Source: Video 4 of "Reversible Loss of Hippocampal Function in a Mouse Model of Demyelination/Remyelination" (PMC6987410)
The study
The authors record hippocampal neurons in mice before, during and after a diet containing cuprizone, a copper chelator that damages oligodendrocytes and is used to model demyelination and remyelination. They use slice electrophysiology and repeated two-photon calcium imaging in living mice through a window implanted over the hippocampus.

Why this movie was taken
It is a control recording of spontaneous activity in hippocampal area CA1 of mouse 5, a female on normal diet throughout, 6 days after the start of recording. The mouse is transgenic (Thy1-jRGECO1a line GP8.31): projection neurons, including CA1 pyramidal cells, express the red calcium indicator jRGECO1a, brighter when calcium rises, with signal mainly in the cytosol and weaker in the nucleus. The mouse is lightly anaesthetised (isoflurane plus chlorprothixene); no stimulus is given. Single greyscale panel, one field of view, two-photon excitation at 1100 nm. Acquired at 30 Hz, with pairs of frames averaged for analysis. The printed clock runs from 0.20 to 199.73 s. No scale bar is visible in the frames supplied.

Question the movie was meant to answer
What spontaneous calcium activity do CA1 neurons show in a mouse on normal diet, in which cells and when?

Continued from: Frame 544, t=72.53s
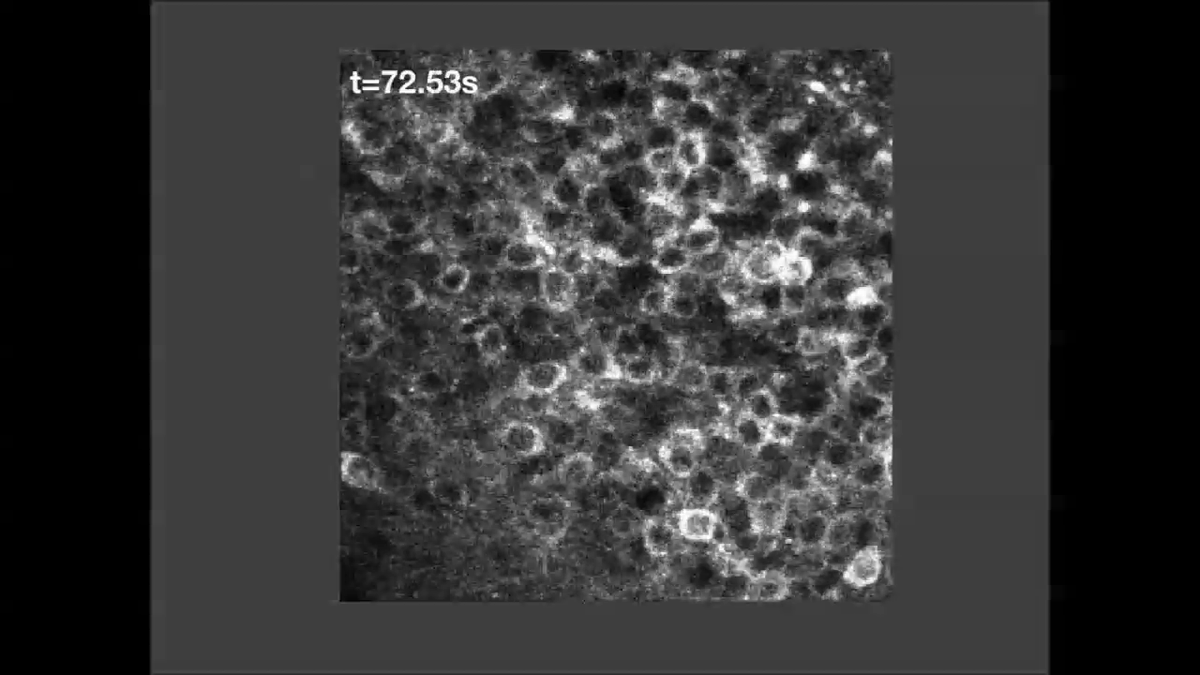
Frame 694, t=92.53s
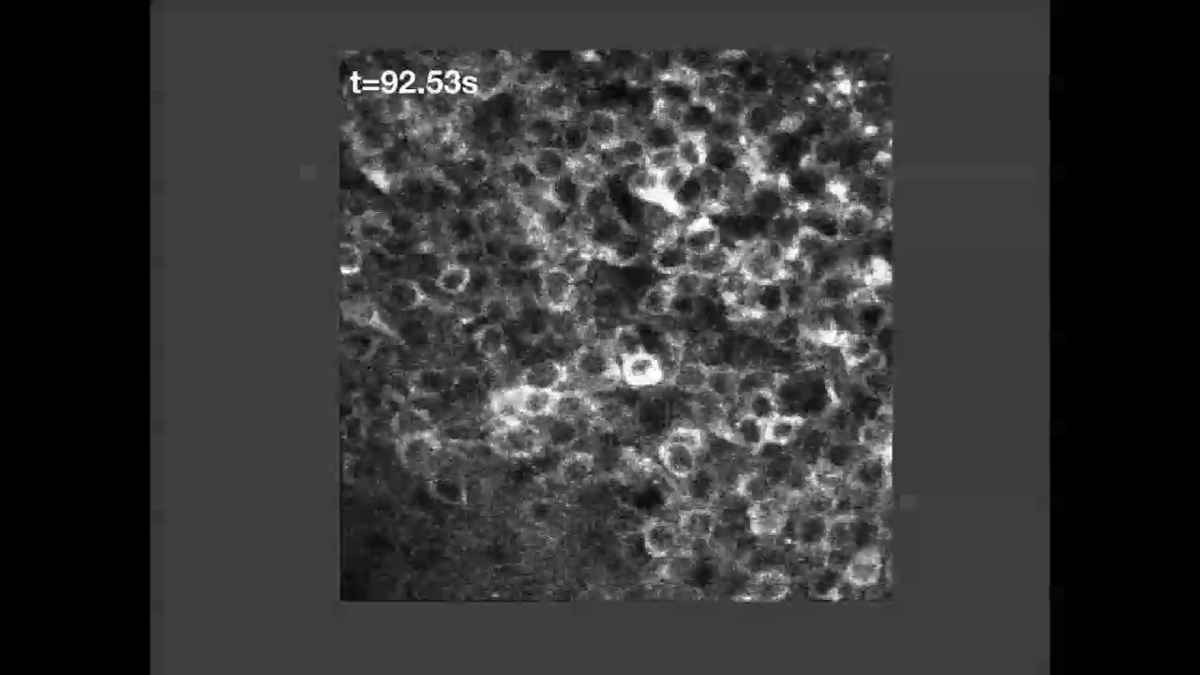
Pyramidal cells go on bursting mostly in small numbers for 20 s, broken by one brief overlap of several cells and ended by another. The lower soma and opposite cluster lit at 72.53 s have cleared their calcium by 75.73 s, when a lone soma flares at the margin of the poorly resolved region. A central soma follows at 79.33 s, and few cells stand out at 82.53 s. About 2 s later, at 84.53 s, at least four separated somata and some thin processes are bright together, and most have faded by 85.73 s. The corner soma, dim at 82.53 s, is bright again by then, so it has probably burst anew.

A small triangular patch between central somata is strong at 79.33 and 89.33 s but weak at 82.53 s. At 85.33 s it lights together with a thick oblique process running into it, so it is probably part of a dendrite. It is bright at 91.33 s before the thick-ringed soma beside it lights, and is fading now while that soma is intense, so the two are separate sources. A lower ring stands out at 89.33 s. By 92.53 s the thick-ringed soma, an elongated profile and a neighbouring cluster have taken over, perhaps through shared input. One touching pair stays moderately bright throughout, more likely strong expression or raised resting calcium than bursting.

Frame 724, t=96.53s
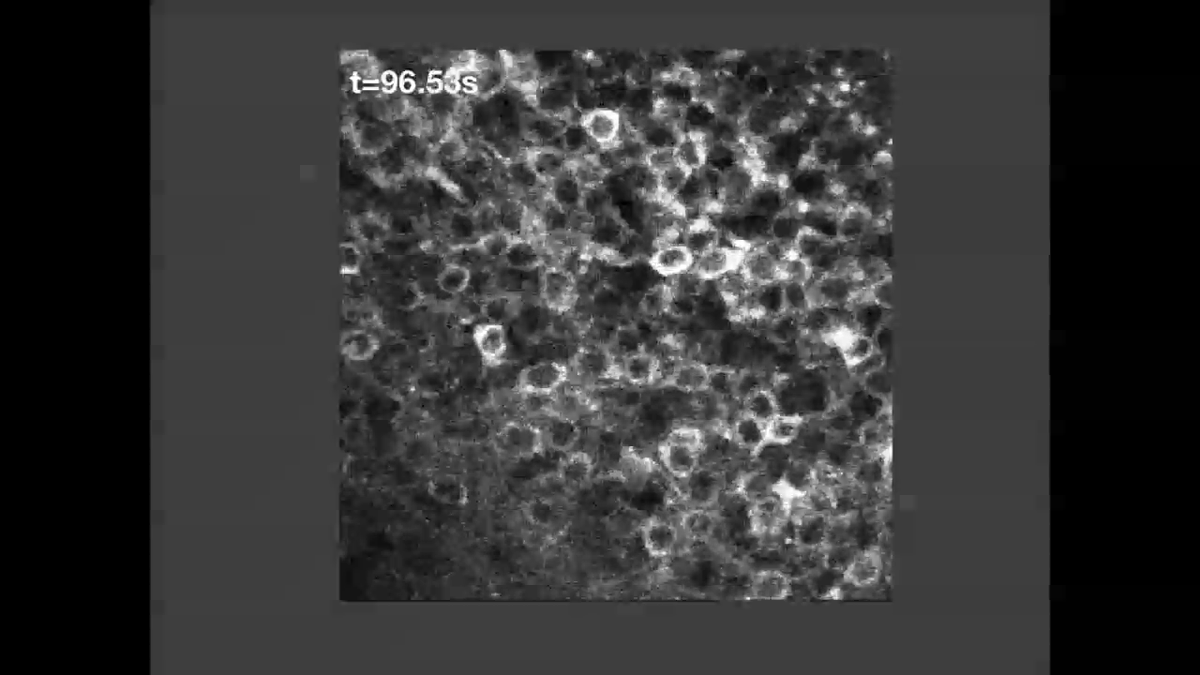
The pyramidal cells active at 92.53 s clear their calcium, single cells burst in succession, and a different scattered set is alight together 4 s later. The thick-ringed soma and the neighbouring cluster drop sharply by 93.33 s, while the elongated profile fades more slowly. A large soma flares at 93.33 s and falls by about half a second later. By 94.53 s a soma next to the thick-ringed one is bright, with calcium in a tapered process that is probably a proximal dendrite. It dims as a lower cell with short processes peaks at 95.33 to 95.73 s.

By 96.53 s at least six separated somata and several thin processes are bright, the widest overlap so far, although most cells still stay dim. The somata join over about 0.8 s: one is up by 95.73 s, others by 96.13 s and the rest in the last 0.4 s, so the overlap is built from staggered, abrupt onsets that fit spike-driven entry. The thick-ringed soma belonged to the groups at 47.67 and 92.53 s but stays dim here: it bursts repeatedly without being needed to recruit the others.

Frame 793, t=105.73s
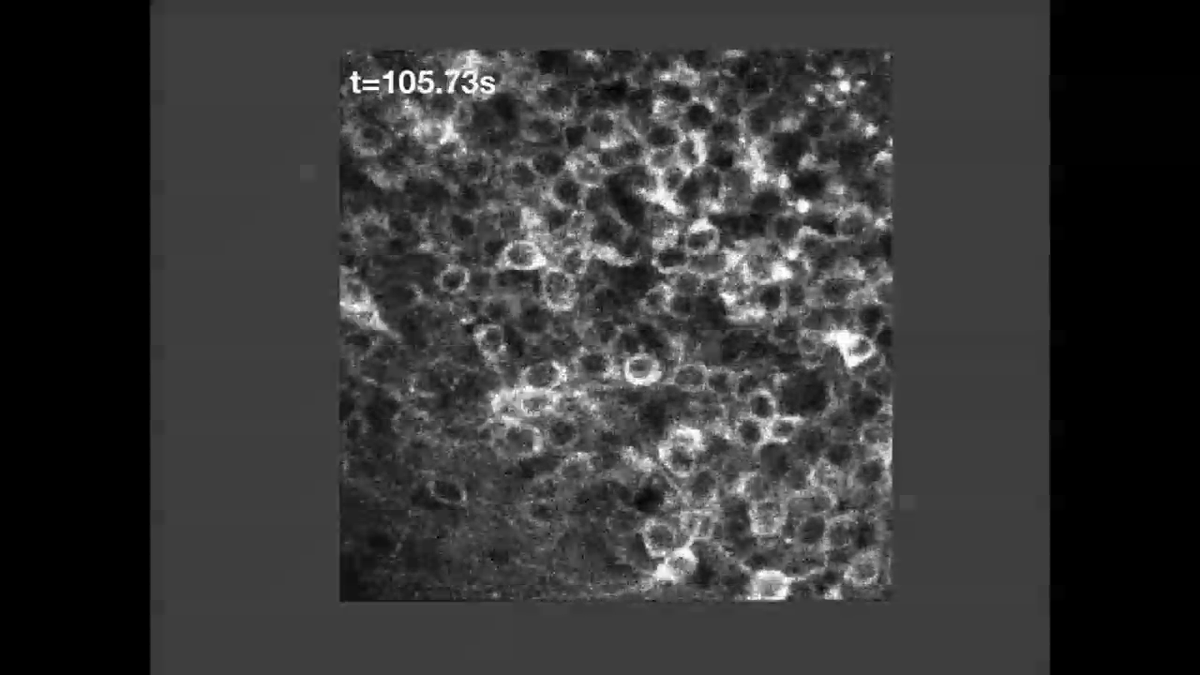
The pyramidal cells lit at 96.53 s have largely cleared their calcium by 98.13 s, and firing passes through small, changing sets before several cells overlap again. An elongated soma with one intensely bright end flares at 99.73 s alongside a separate cluster across the layer, and both have faded by 101.33 s. A small round cell, a faint ring at 101.33 s, is intensely bright at 102.53 s and back near its earlier level by 104.13 s, as expected of a brief burst followed by clearance.

A lower soma then flares at 104.13 s, its nucleus partly hidden; by 105.73 s it is a dimmer ring and a touching neighbour is bright, so adjacent cells again take turns. At least five other separated somata are now bright, including one at the field's edge with a tapered process, probably a calcium-loaded dendrite. This overlap follows the last by only about 9 s, with different cells prominent, which fits irregular shared input or chance better than a regular slow rhythm.

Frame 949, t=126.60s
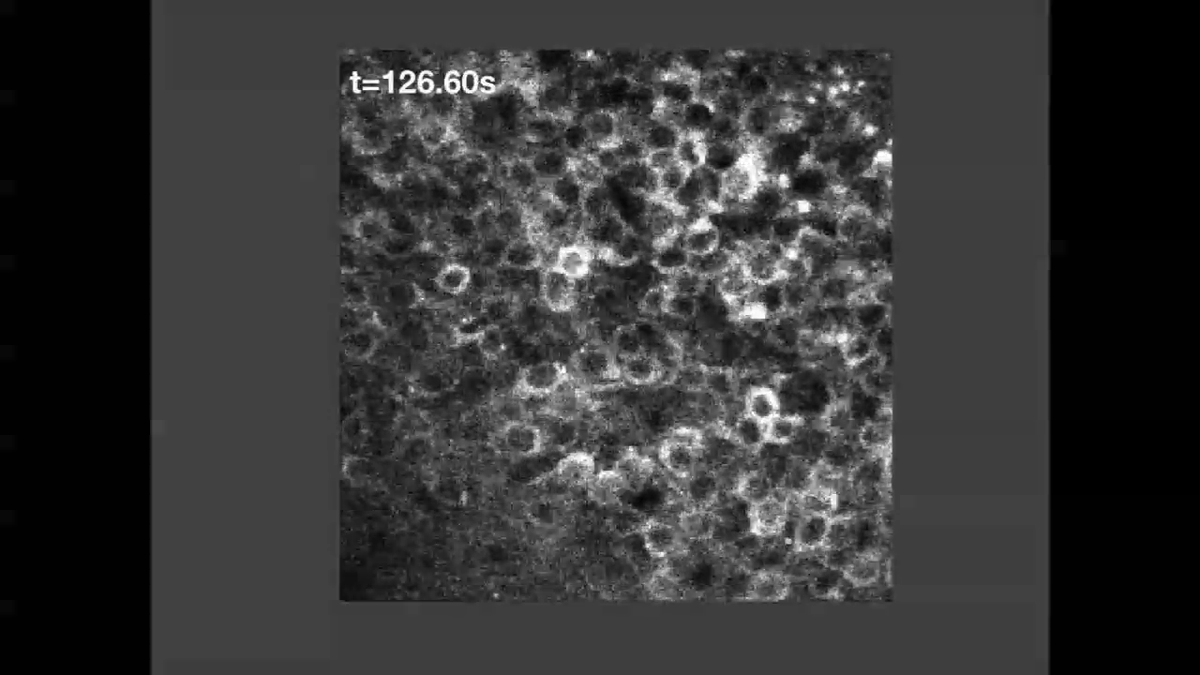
CA1 pyramidal cells go on bursting in small, changing sets, and one touching pair shows that neighbours can be recruited together once and separately the next time. The lower somata and edge cell lit at 105.73 s have cleared their calcium by 109.40 s, when a soma on the far side of the layer flares with its nucleus hidden. It is down at 112.60 s and intense again at 116.20 s, so it probably burst twice.

At 112.60 s both members of the pair are bright, with long thin neurites, probably dendrites, carrying calcium along the layer. By 123.00 s only the oval member fires. In a cluster of three small cells, one with a short process flares at 116.20 s and a different member at 126.60 s. Activity is sparse at 119.80 s. The elongated ring cell bright at 123.00 s has dimmed by 126.60 s as its neighbour lights. Cell-specific input and local inhibition probably set who joins each time.

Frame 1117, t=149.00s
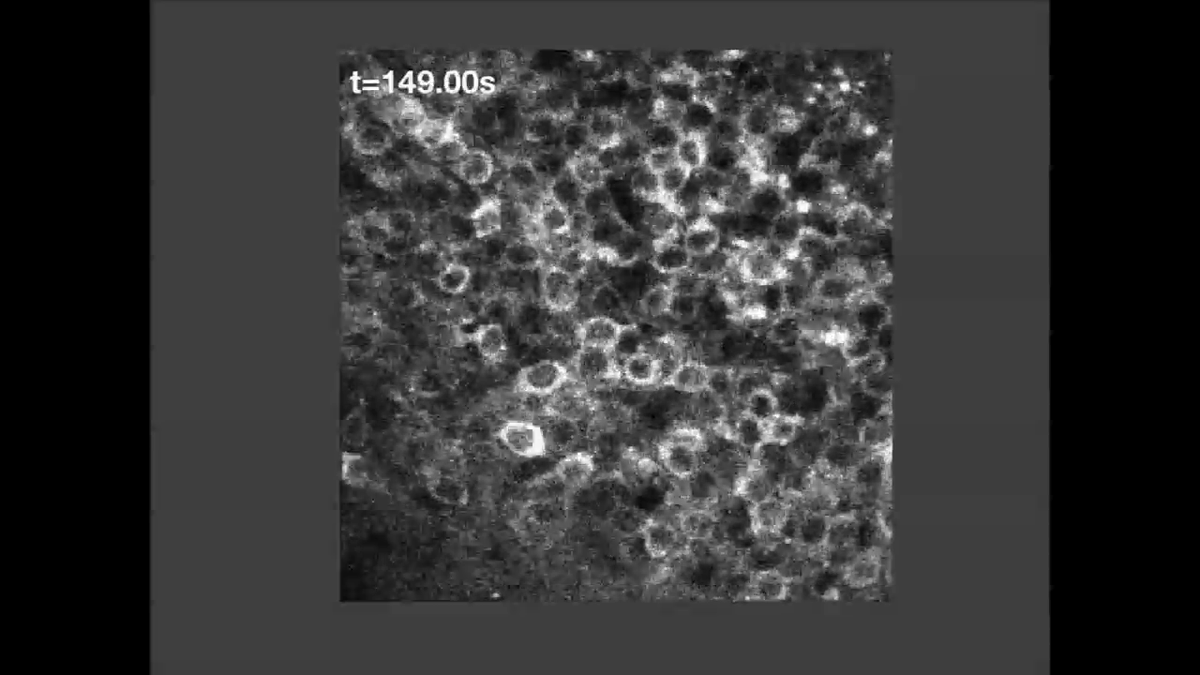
Pyramidal cells keep firing in changing sets, and one oval soma shows a strong burst with calcium also lit in long processes beside it. This cell, the oval member of the earlier pair, is bright from about 128.2 to 129.8 s, is back near rest by 131 s, and bursts again briefly at 138.2 and 142.2 s. At 145.40 s it is intense, its touching partner is raised and long processes are lit on both sides; it has fallen back by 149.00 s. The processes are probably dendrites invaded by back-propagating spikes, from the oval cell, its partner or both. Since main apical dendrites should run mostly across this plane, they may be basal branches or belong to a tilted cell.

Elsewhere a small ring soma flares at 134.20 s and activity is sparse at 137.80 s. By 141.40 s several separated cells are lit, including one near the poorly resolved corner and one at the opposite margin; both have dimmed by 145.40 s. The soma below the oval cell bursts repeatedly, at 127.4, 137.0, 142.2, 147.0 and 149.00 s, returning towards rest in between. Only the burst at 142.2 s coincides with one in the oval cell, so these nearby cells mostly burst separately.

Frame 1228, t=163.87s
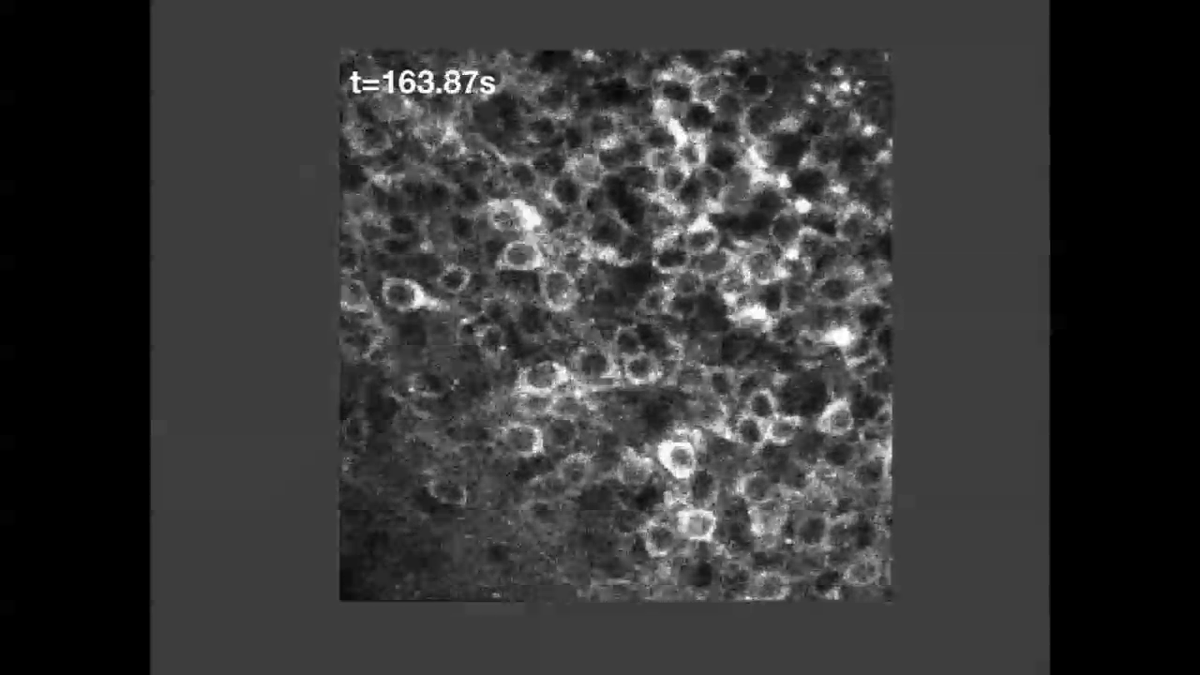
CA1 pyramidal cells keep bursting in brief, changing sets, and about six separated somata are bright together by 163.87 s. The soma below the oval cell has cleared its calcium by 151.40 s, when two other somata flare with nuclei partly hidden, along with a profile toward the opposite margin. All three have dropped by 153.80 s. One of them touches a soma below it that is raised at 153.80 s and intense at 163.87 s, so these neighbours also burst separately.

Activity thins by 156.60 s. At 159.00 s a small ring soma flares with little else except a short process lower in the layer; it loses about half its extra signal within 0.4 s and is back near its neighbours' level by 161.47 s, a discrete burst followed by clearance. The final group includes a soma with a tapered process, probably a calcium-loaded dendrite.

A long process beside the oval cell is bright at 151.40 s while that soma is modest, and fainter at 153.80 s when the soma is intense, so at least some of the neurites there belong to other cells.

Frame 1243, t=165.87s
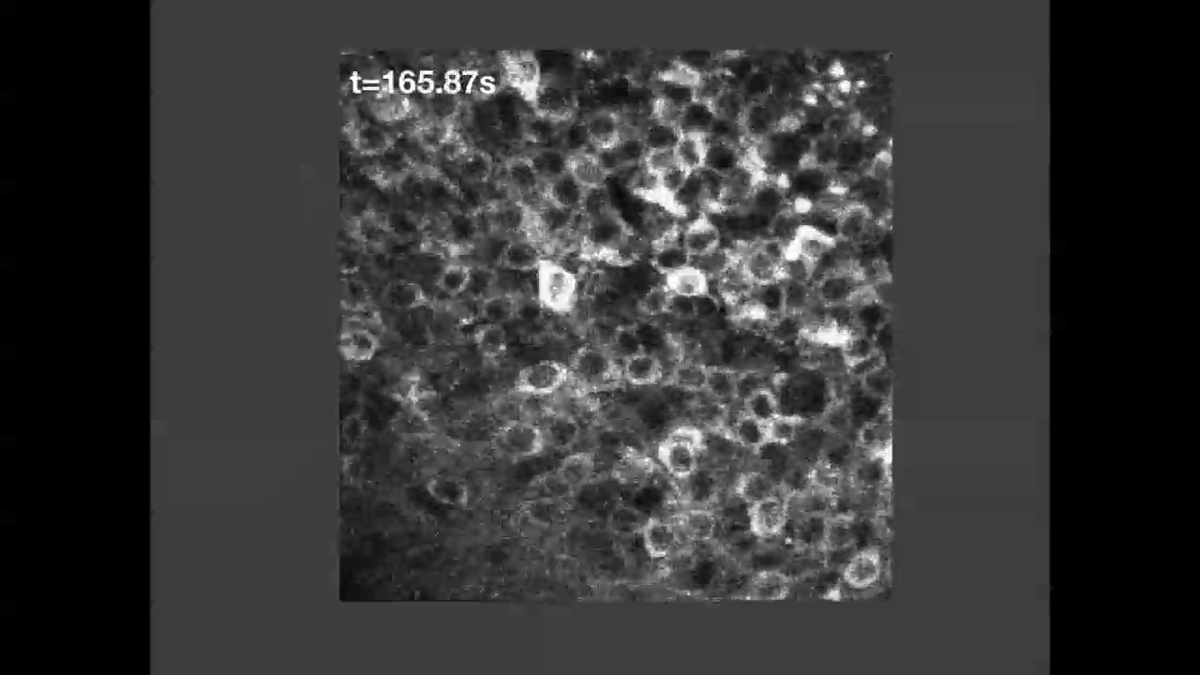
CA1 pyramidal cells hand firing from cell to cell for about 1.2 s, fall almost silent at 165.47 s, and then several separated cells are recruited almost together. The soma with the tapered process clears most of its calcium by 164.67 s, while a corner soma flares at 164.27 s and decays. A cell touching the bright lower soma peaks at 164.67 s as that soma dims, and another lower soma peaks at 165.07 s, so neighbours still burst in turn.

By 165.87 s at least four somata or soma-like profiles are intense, including an angular and a round cell that were faint to moderate rings 0.4 s earlier. Such closely matched onsets, like those at 23.67 s, point more to shared excitation, perhaps a CA3 volley, than do overlaps built from staggered bursts such as those at 69.33 and 96.53 s, though among so many independently active cells chance could also produce them. Most neighbours stay dim, so any such volley reaches threshold in few cells.

The long process beside the oval cell flares at 164.67 s without a matching rise in that soma, strengthening the case that it belongs to another neuron, although a local dendritic event is possible.

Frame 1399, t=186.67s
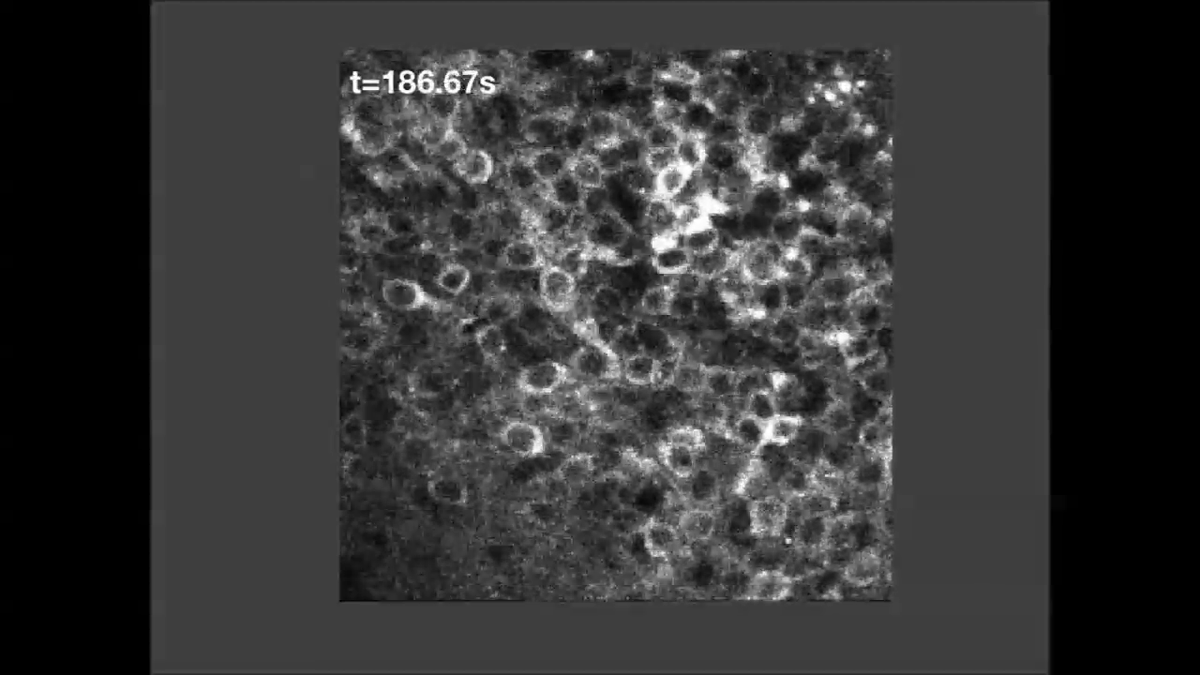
Pyramidal cells recruited together at 165.87 s go on to burst separately, so joining a group then did not bind them into a fixed ensemble. All have cleared most of their calcium by 169.47 s. The angular soma fires again at 176.27 s, intense and with a short tapered process lit, while the round cell that accompanied it stays dim. A lower soma is moderately bright at 169.47 s, falls, then is intense at 179.87 s and down again by 183.07 s, so it probably burst anew.

At 172.67 s the oval cell brightens with somata below it, and a long thin neurite, probably a dendrite, extends toward the poorly resolved corner.

After a quiet moment at 183.07 s, a tight patch of adjacent somata and processes is lit by 186.67 s, together with distant cells, one with a long process. The patch is assembled in steps: the wedge and the triangular profile beside it brighten at 185.47 s, whereas a ring soma and a lower profile rise only at 186.67 s, as the first ones fade. The neighbours are therefore several sources with overlapping transients, and the staggered onsets argue against one shared trigger for the whole patch.

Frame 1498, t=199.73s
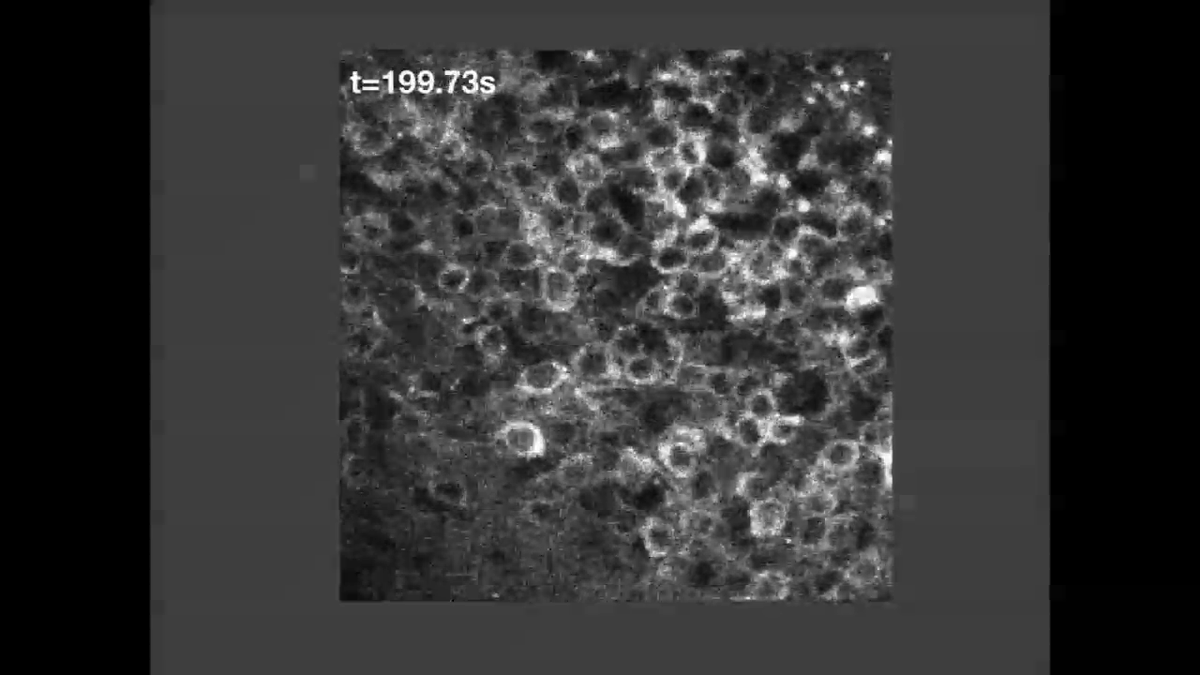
CA1 pyramidal cells keep bursting in small, changing sets to the end of the recording. The patch and distant cells lit at 186.67 s have cleared most of their calcium by 188.67 s. A small round soma bursts twice: it is intense at 191.07 s, has lost about four-fifths of the extra signal by 192.6 s, and is intense again at 193.47 s before fading to a modest ring by 195.47 s. Its neighbour with the tapered process, dim then, is intense at 197.47 s and nearly lost by 199.73 s, so these cells again burst separately.

The patch also comes apart here: its ring soma is bright at 191.07 s without the rest, and the triangular part flares at 193.47 s. Local clustering therefore need not mean a locked group.

At the end, a lower ring soma and a compact cell near the opposite margin are bright while most neighbours stay dim. Over 200 s, spontaneous activity is sparse and irregular, and separated cells overlap about as often as independently firing cells would.

